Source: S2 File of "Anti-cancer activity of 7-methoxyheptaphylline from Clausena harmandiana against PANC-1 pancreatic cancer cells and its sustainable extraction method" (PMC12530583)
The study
The authors isolate 7-methoxyheptaphylline (7-MH), a carbazole alkaloid from root bark of the plant Clausena harmandiana, test it on the human pancreatic cancer cell line PANC-1 in culture, and develop a method for extracting it.

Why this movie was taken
It is the wound healing assay. PANC-1 cells were grown as a monolayer in split-well inserts that leave a defined cell-free gap, then kept in nutrient-rich medium (DMEM) and filmed in a CO2 incubator with a CytoSMART digital microscope. Three panels side by side: left, untreated control (Ctrl); middle, 25 µM 7-MH; right, 50 µM 7-MH. Cells are grey, with no fluorescent marker described. The blue overlay is not explained in the text; it appears to mark the cell-free area, which the authors measured in Fiji. Images were taken every 15 min for 24 h; the printed clock (apparently hours:minutes) runs from 00:00 to 24:00. Scale bar 200 µm.

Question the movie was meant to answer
How do the gap and the cells at its edges change over 24 h in each of the three conditions, and do the conditions differ?

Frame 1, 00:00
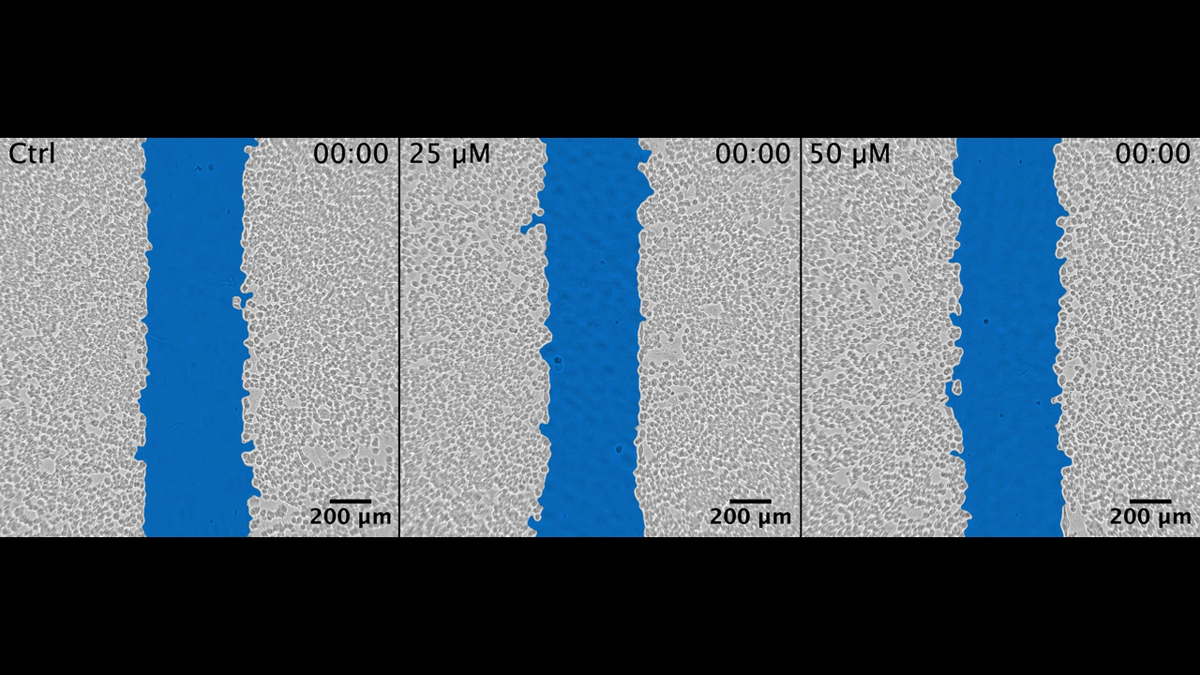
PANC-1 cells, a human line from pancreatic ductal carcinoma, form three dense epithelial-like sheets, each facing an open strip that gives the border cells a free edge. In cultures like this, cells released from contact on one side typically extend Rac- and Arp2/3-driven lamellipodia, grip the substrate through integrin adhesions and pull forward by actomyosin contraction, while cell-cell junctions transmit that pull to the rows behind. The experiment asks whether 7-MH weakens this advance. Because the medium is nutrient-rich and filming lasts 24 h, division could also help fill the gap, and a drug that kills cells or blocks their division could slow closure without acting on the migration machinery.

For now the sheets have not started to invade. The gaps average about 490 µm in control and at 50 µM and about 460 µm at 25 µM, and the margins are fairly straight, with only single-cell bumps, a notch at 25 µM and a few cells at the very border, as expected where an insert wall moulded the edge rather than a scrape tearing it. Cells behind the front are small, compact and tightly packed with scattered bare pockets, somewhat looser near the 25 µM edge. No condition shows obvious broad lamellipodia or widespread death, so the drug has produced no evident difference yet.

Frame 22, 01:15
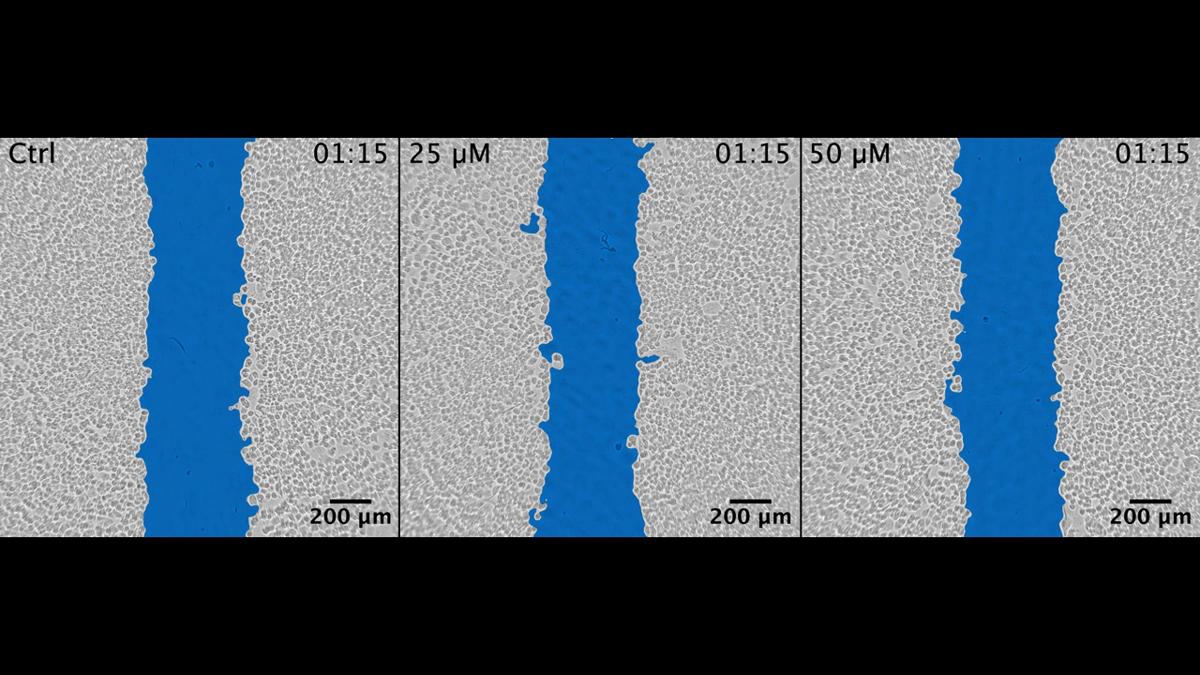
The sheets have barely begun to migrate: in 75 min the average gap falls only from about 489 to 475 µm in control, 463 to 452 µm at 25 µM and 491 to 481 µm at 50 µM, so each front creeps forward by much less than one cell diameter. The three creep at similar rates. In other epithelial sheets a slow start reflects the time border cells need to polarise, build new adhesions and pass tension to the rows behind.

The clearer change is inside the control sheet, where several small bare pockets shrink or fill, probably because neighbouring cells spread and settle into locally free substrate. At the control front, one cell holds out a short, narrow protrusion from 00:15 onward, but no broad lamellipodium or leader-cell finger follows.

At 25 µM, a pocket beside the front persists, and from 00:45 the marked cell-free area reaches toward it, which could be a slight parting of border cells or a change in edge detection. No drug effect on closure is evident yet, and neither dose shows widespread rounding or detachment suggesting rapid toxicity.

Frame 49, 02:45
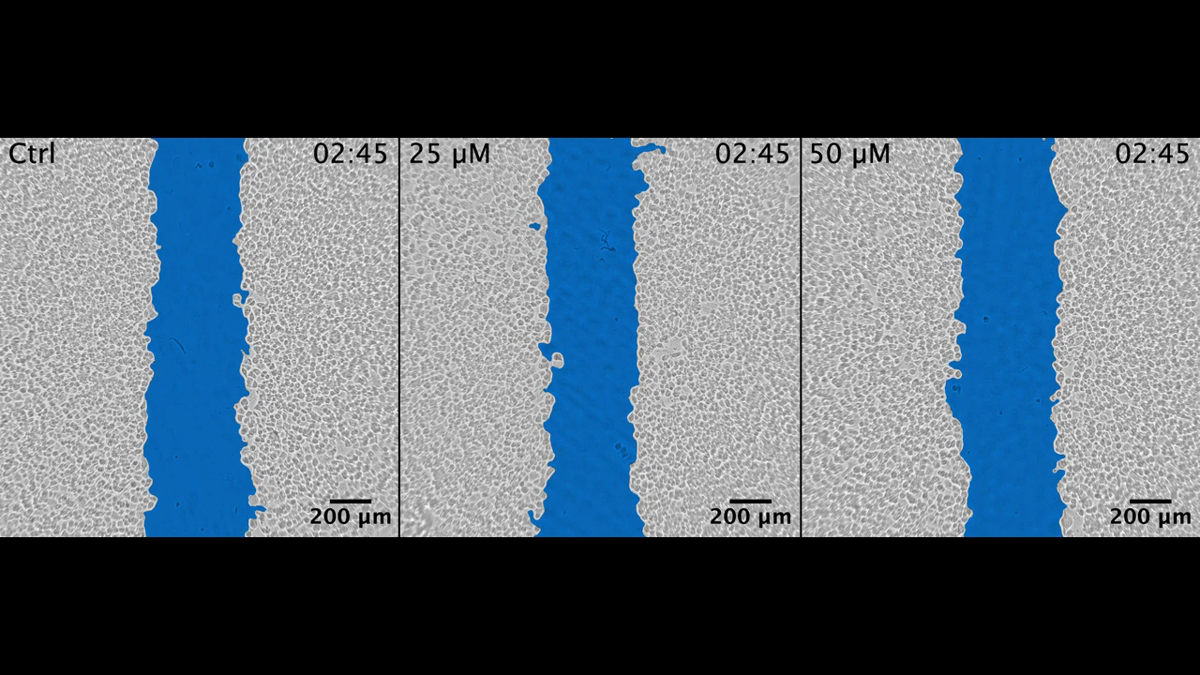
The control sheet is picking up speed. Its gap now closes at about 17 µm/h, and most of the gain comes from its left front, which moves about 26 µm along the upper half and 16 µm along the lower. The border cells stay joined in a continuous margin, so this is probably early collective spreading, without a leader-cell finger. The treated sheets also advance, the gap losing about 12 µm/h at 25 µM and 6 µm/h at 50 µM. The order fits a dose effect, but one short interval in one field cannot show it.

At 25 µM, neighbouring cells close the notch on the right within about 15 min and the left pocket shrinks more slowly, so the suspected parting there was minor or partly edge detection.

Lower on the right at 25 µM, border cells bulge at 01:45–02:00 and touch a cell that has been lying alone in the gap since the start. By 02:30 a small lobe has pulled away from the front and sits beside that cell as a loose cluster; a round cell at 50 µM loses its link by 02:45. All remain faintly visible inside the marked area, so that area counts isolated cells as open space. Weak adhesion could explain the separations, but death is not shown.

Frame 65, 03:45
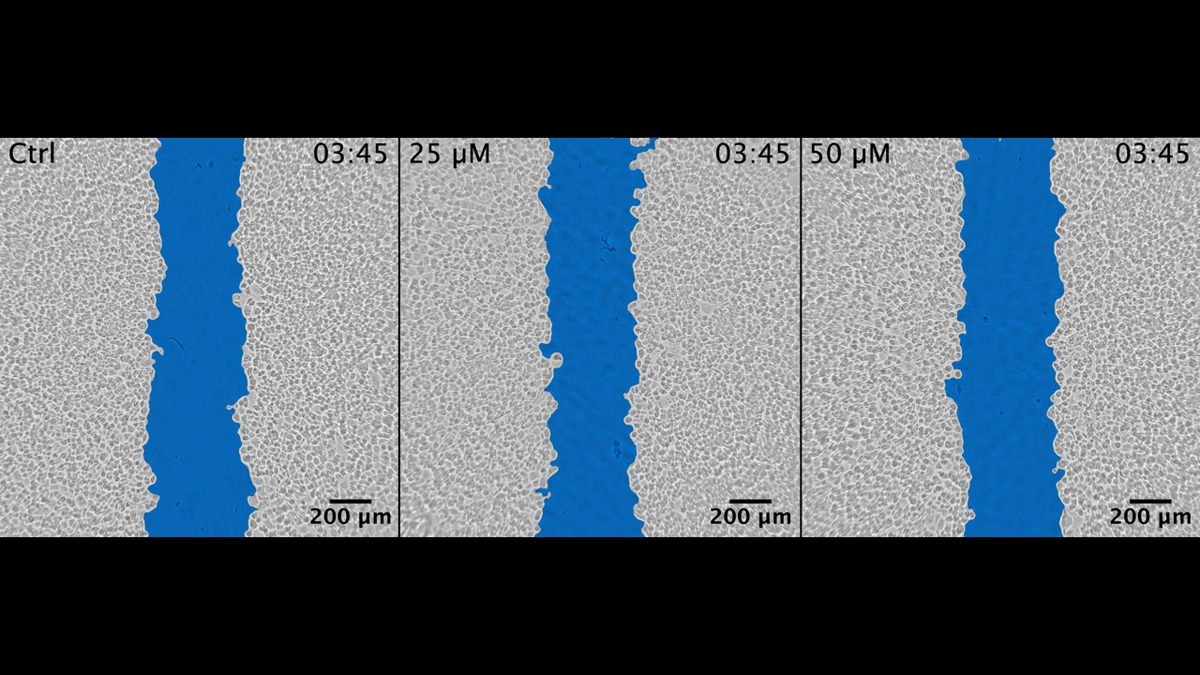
All three sheets are now advancing, the control fastest: its gap loses about 20 µm in this hour, against about 14 µm at 25 µM and 13 µm at 50 µM. In control both upper fronts move in by roughly 11–16 µm as joined margins, while the lower half gains less. On the right, one border cell holds a thin protrusion from 03:00 onward, but no finger of followers forms behind it, so it is probably probing the substrate rather than leading.

The cells at 50 µM also probe. One extends a short protrusion by 03:15 and withdraws it within 15 min, while a rounded border cell on the right bulges steadily outward by about half its diameter. The treated cells can therefore still protrude and move forward; any early effect of 7-MH is on speed. At 25 µM, the left-hand pocket closes.

The 50 µM cell that had lost contact touches the front again at 03:15–03:30, then separates by 03:45 and stretches out along the edge. It is repeatedly making and losing a contact, which a dead, detached body would be unlikely to do.

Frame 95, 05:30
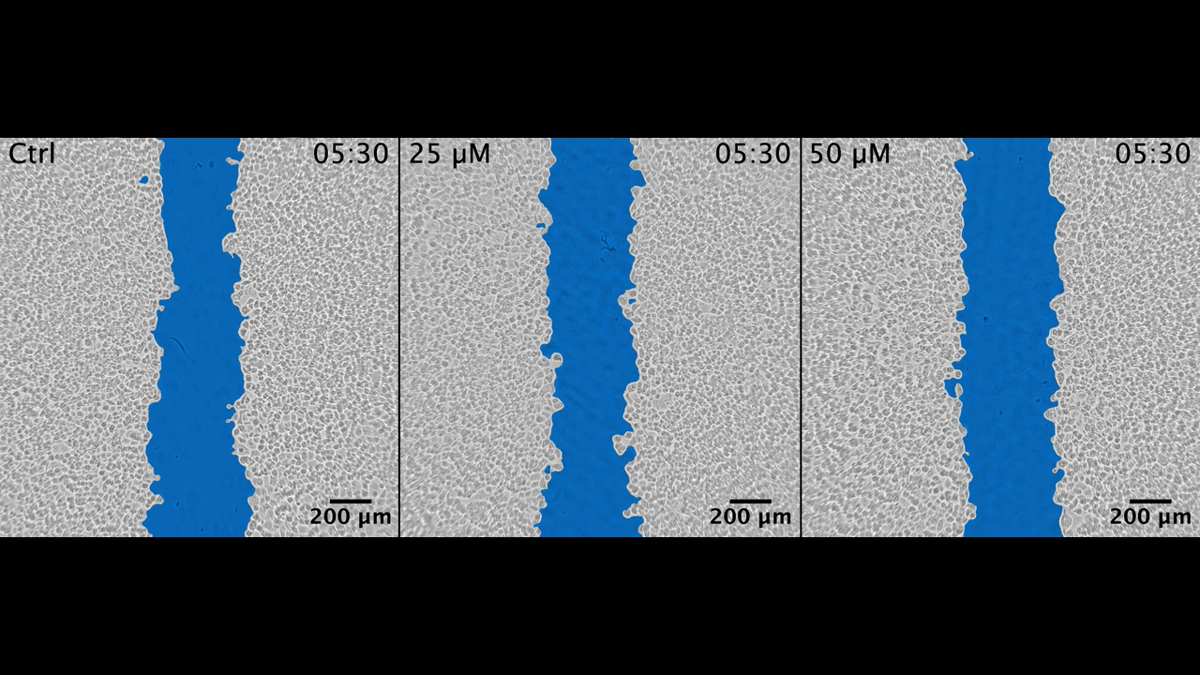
The control sheet reaches its fastest collective advance, the gap closing at about 23 µm/h. The upper half of its left front gains about 32 µm as a joined margin, building a shallow bulge, and the upper right front comes in by about 20 µm, with a cell lobe pushed out ahead. The narrowest gap is roughly 265–300 µm. The lower half lags, so recruitment along the front is uneven. The cells in the first 120 µm behind the edge also drift toward the gap, on average over the first 5 h more than twice as fast as those at either dose. The advance therefore involves several rows, probably sharing traction through their junctions.

The treated sheets advance more slowly, about 14 µm/h at 25 µM and 7 µm/h at 50 µM. At 25 µM, a small cell cluster lying off the right front makes a thin contact at 04:15, appears separate at 04:30, then joins through a widening bridge by 05:00. Separation is therefore reversible, which argues against these cells being dead. Another cell extends a short process at 04:00 and withdraws it within 15 min. The contrast now favours slower treated migration in dose order, although control variability remains unknown.

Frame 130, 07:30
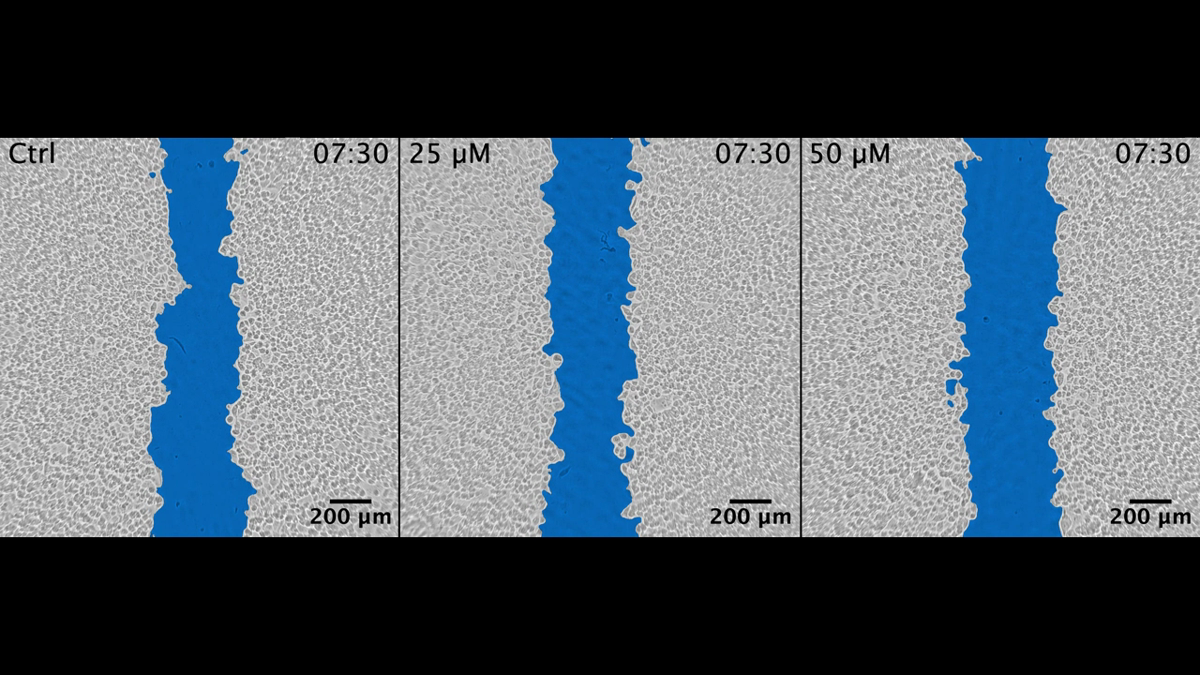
The control sheet is now advancing behind what looks like a leader cell. At the point of the left bulge, one border cell keeps a protrusion facing the gap throughout the interval, although its shape changes: lengthened by 06:00, blunt at 06:45, thin and forked at 07:00. The protrusion is probably extending, gripping and partly retracting in cycles. Unlike earlier probing cells, this one has followers: the joined margin above it moves forward, the bulge sharpens into a wedge, and its tip gains roughly two cell diameters. The narrowest gap falls to about 220 µm. Just below, another cell extends a process at 06:45 and loses it by 07:00 without recruiting neighbours, so protrusion alone is not enough. The opposite margin also comes in slightly, by about 13 µm.

Treated sheets move on without building such a wedge, at about 9 µm/h at 25 µM and 7 µm/h at 50 µM, against 18 µm/h in control. On the right at 25 µM, a border cell reaches out at 06:00, stays linked only by a thin neck at 06:15 and has pulled free by 06:30, lying just off the edge as a faint body. The separate cluster lower down stays attached around a small pocket. A cell leaving instead of leading suggests weak coupling to its neighbours, but contraction could also part them.

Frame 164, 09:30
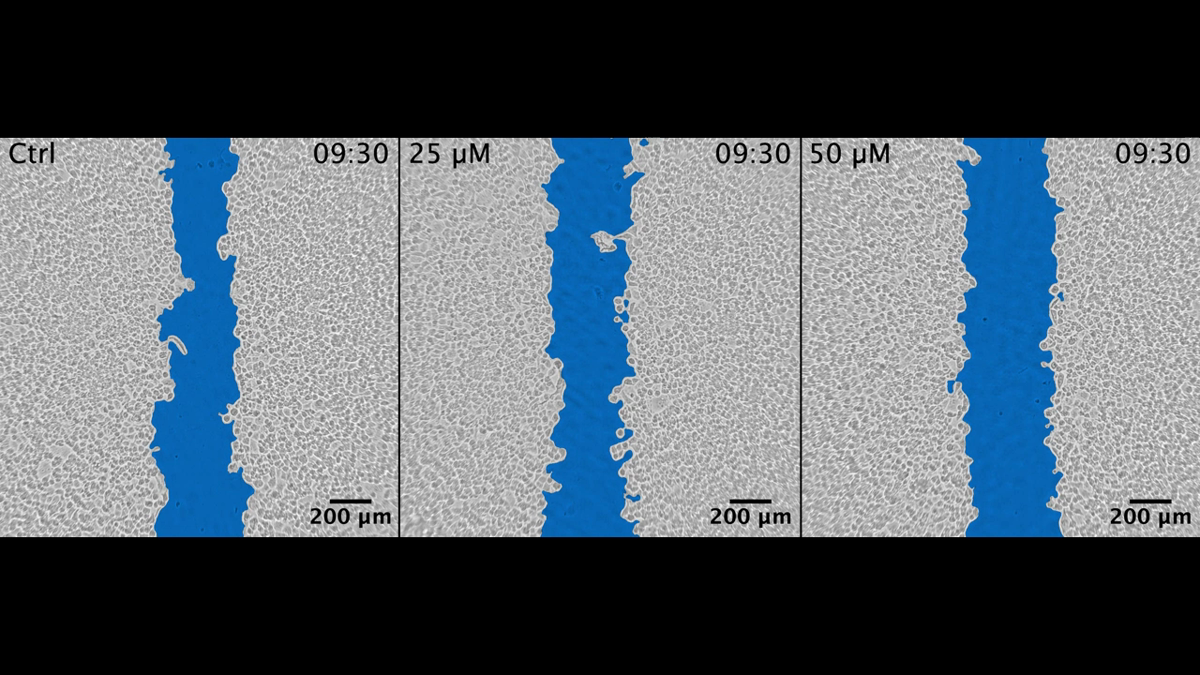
The control sheet advances from both sides while the tip of its leader wedge stalls. The left front still gives more of the gain, about 18 µm on average against about 10 µm on the right. Cells across from the wedge fill a notch by 08:00, and the margin there and above it moves in while staying joined. The leader keeps changing between thin, blunt and forked, but its tip gains little, perhaps held back by cells attached behind it. The narrowest gap is now roughly 180 µm. The curved process that appears below the wedge at 08:45 was already lying in the gap, so it is probably debris touched by the front.

At 25 µM, a border cell on the right reaches a dark branched filament by 08:00 and holds it. The filament had lain without moving or changing shape for hours, so it is probably debris, but under the cell's grip it starts to turn, so that cell can evidently pull. Just below, the cell that pulled free earlier regains a thin link at 08:00, breaks it by 08:45 and begins to crawl on its own, changing shape.

Both treated sheets keep moving: the gap loses about 14 µm/h at 25 µM, close to the control's 15, and about 8 µm/h at 50 µM. At 50 µM, the left-edge pocket shrinks as neighbours spread.

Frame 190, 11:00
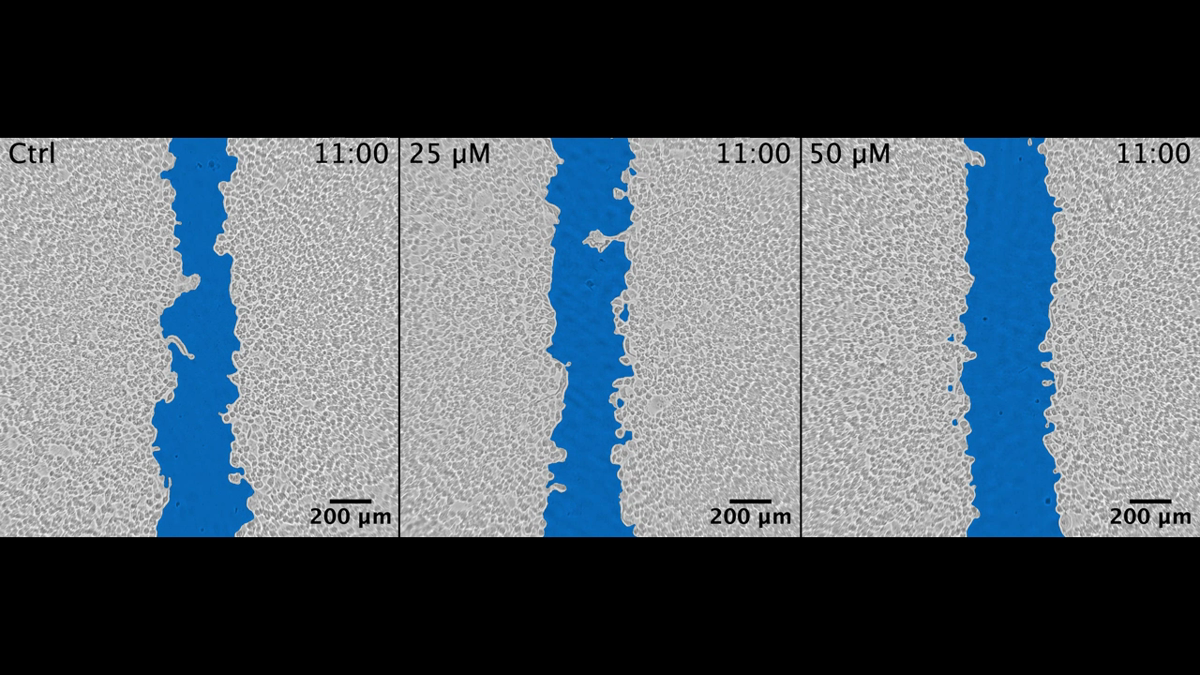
The control's leader wedge starts moving again, so the stall was temporary. Its tip still switches between spiked, forked and blunt, but now gains about one cell diameter, mostly by 10:30, and the wedge thickens behind it. This suggests that attached cells are catching up and easing the restraint. Opposite and above, the cell lobe also pushes in, and below it a border cell holds a pointed process from 10:15 onward. The narrowest gap is now about 150 µm, and the average gap about 307 µm, closing at about 10 µm/h.

At 25 µM, the border cell on the right keeps its grip on the filament, which turns and is drawn farther into the gap, while a pale, flat area beside it is probably a cell spread over it. Below, the single cell continues to crawl, changing shape as it goes. At the right fringe cells stand apart around small pockets, yet the sheet closes at about 16 µm/h, part of that being the outlined filament and its cell. It is therefore at least keeping pace with the control now.

At 50 µM, cells on the left seal a notch by 10:00, leaving small enclosed pockets, and one protrusion stands out by 11:00. Both fronts creep on at about 8 µm/h together, and the gap averages about 400 µm.

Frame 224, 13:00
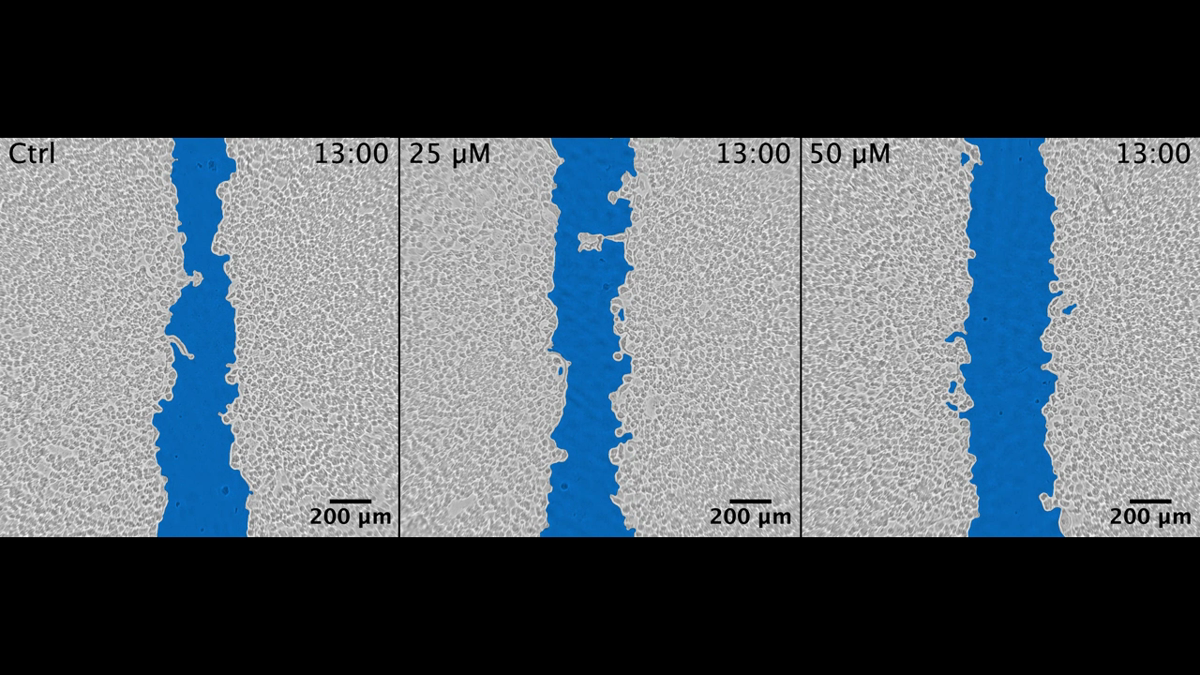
The control sheet keeps closing, but more slowly, at about 8 µm/h, and its leader's followers now do more than its own tip. Cells along the flank just below the leader fill in part of the notch there, while the leader changes from a thick wedge to a small head on a thin neck. It is probably being stretched between its forward grip and the cells attached behind it. With the opposite margin also inching in, the narrowest gap falls to roughly 135 µm; the lower part stays far wider.

At 25 µM, right border cells fill a notch and enclosed pocket by 12:00, making a solid lobe, so this fringe can regain cohesion. On the left, a small pocket opens behind elongated border cells by 12:00 and persists. Lower down, a dumbbell-shaped cell loses its link by 11:30, rounds up and stays almost in place. The other single cell, which left the right front earlier, keeps crawling and turns back toward that front for a while, so a cell alone in the gap can move here without a steady direction.

At 50 µM, the left border pockets enlarge late and one appears on the right only at 13:00, possibly cells parting or edge detection. Its fronts still creep in, about 6 µm/h together, similar to 25 µM in this interval.

